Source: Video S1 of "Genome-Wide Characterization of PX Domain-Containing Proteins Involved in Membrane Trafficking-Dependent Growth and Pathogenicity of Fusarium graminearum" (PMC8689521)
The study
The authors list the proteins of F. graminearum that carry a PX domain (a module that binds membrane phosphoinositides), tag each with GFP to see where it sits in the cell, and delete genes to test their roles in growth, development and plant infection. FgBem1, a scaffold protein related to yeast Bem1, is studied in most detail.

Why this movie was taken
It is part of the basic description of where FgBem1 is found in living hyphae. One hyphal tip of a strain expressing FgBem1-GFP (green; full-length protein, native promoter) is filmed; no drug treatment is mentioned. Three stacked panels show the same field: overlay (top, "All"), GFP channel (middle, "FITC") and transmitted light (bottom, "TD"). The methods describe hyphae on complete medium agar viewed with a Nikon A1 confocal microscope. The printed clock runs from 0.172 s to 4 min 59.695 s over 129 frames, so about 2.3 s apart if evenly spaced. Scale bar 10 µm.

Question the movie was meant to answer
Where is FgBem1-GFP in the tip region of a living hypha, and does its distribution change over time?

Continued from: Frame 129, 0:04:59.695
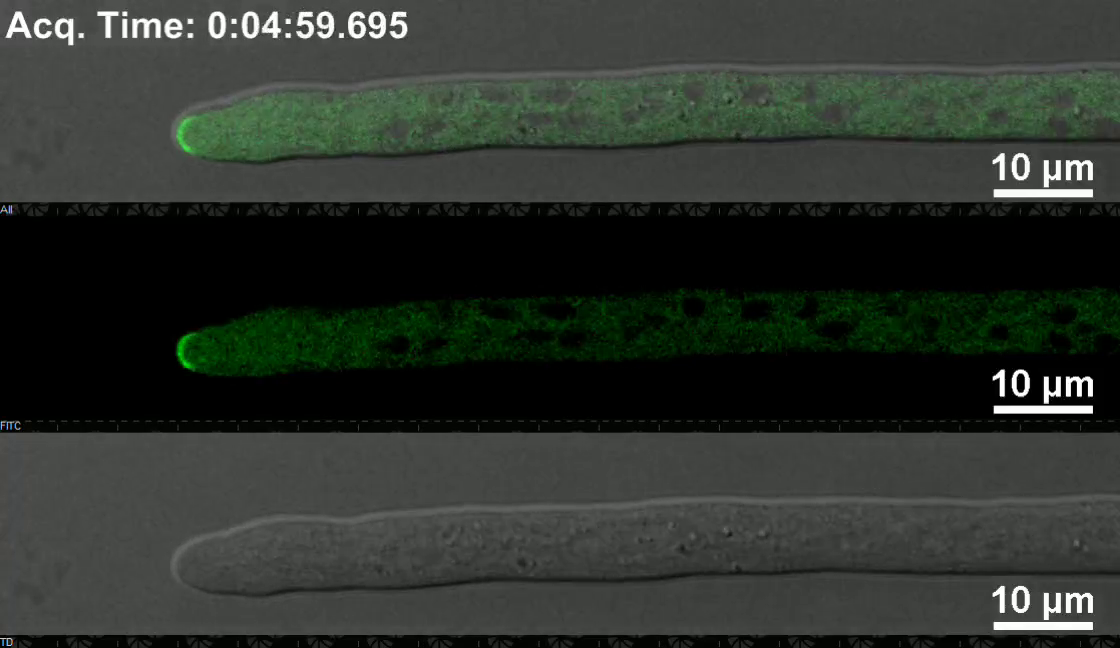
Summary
The hypha elongates by adding membrane and wall at its apex, and FgBem1 marks the cortex there throughout. In yeast, Bem1 links Cdc42 to its activator; FgBem1 probably acts similarly, but this movie tests neither Cdc42 nor function.

From 0:00 to about 2:51 the tip grows steadily at roughly 4.5 to 5 µm/min. Between about 2:49 and 2:56 cytoplasm surges forward along the whole visible hypha, and from about 2:53 to 3:05 the tip almost stops (under 1 µm/min). It then re-accelerates, reaching about 4 µm/min by 3:45 and holding that to the end, gaining some 21 µm in all. The tube also narrows and widens: a waist and swelling begin to form near 1:57 at steady speed, and by 4:15 a second narrow tip grows from broad shoulders that widened during and after the stall.

The FgBem1 cap is never lost, and new flanks keep no labelled trail. It must therefore be retained or renewed as the apex advances, probably by exchange with the cytoplasmic pool. The cap shrinks to about half its strength roughly ten seconds after the tip stalls, and is fully restored only after growth has resumed.

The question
FgBem1-GFP concentrates in a crescent on the apical cortex, with a dimmer pool throughout the cytoplasm that is excluded from some organelles. The movie answers the location clearly: from 0:00 to 4:59 the cap sits at the foremost point although the apex has moved many cap depths.

It answers the change over time partly. The position relative to the apex is stable, including through the stall. The cap's strength varies about twofold: it is low near 0:45 to 1:05, 3:05 to 3:33 and briefly at 4:22, and high at 1:15 to 2:40 and 4:10 to 4:15. Only the second low comes with slow growth, and focus could contribute to all of them. Light microscopy also cannot separate membrane-bound FgBem1 from protein just beneath the membrane, and one hypha cannot show how general this is. The apex is also not its only site: in the paper's companion movies FgBem1 gathers at forming septa, and so does a version lacking the PX domain, so that domain is not essential for recruitment there. This does not say what holds it at the tip.

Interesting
1. Cytoplasm surges, the tip stalls, and only then does the FgBem1 cap weaken. This order suggests that the cap responds to growth rather than sets it. I am confident of the surge and stall, and fairly confident of the order, but it is a single event and focus could affect cap brightness. Longer movies of many tips, with z-stacks and a vesicle or exocyst marker, would show what falls first.

2. The tube narrows and widens along its length, once without any change in speed. Shifts in the area over which FgBem1 and exocytosis spread could set tube width. Confidence is moderate for the shape and low for the cause. In other fungi, growth and vesicle signals pulse with periods of about 17 to 30 s (PMC12704382), far shorter than the changes here, so this need not be the same rhythm. Measuring cap arc against dome width in many tips would test the link.

3. The leading FgBem1-free organelle can be followed throughout and stays about 22 to 24 µm behind the apex while the tip grows 21 µm. Because organelles all moved together in the surge, bulk flow can clearly carry them, though motors may hold the steady spacing. Nuclear and vacuolar markers would identify these bodies; microtubule depolymerization and tracer particles would help separate transport from flow.

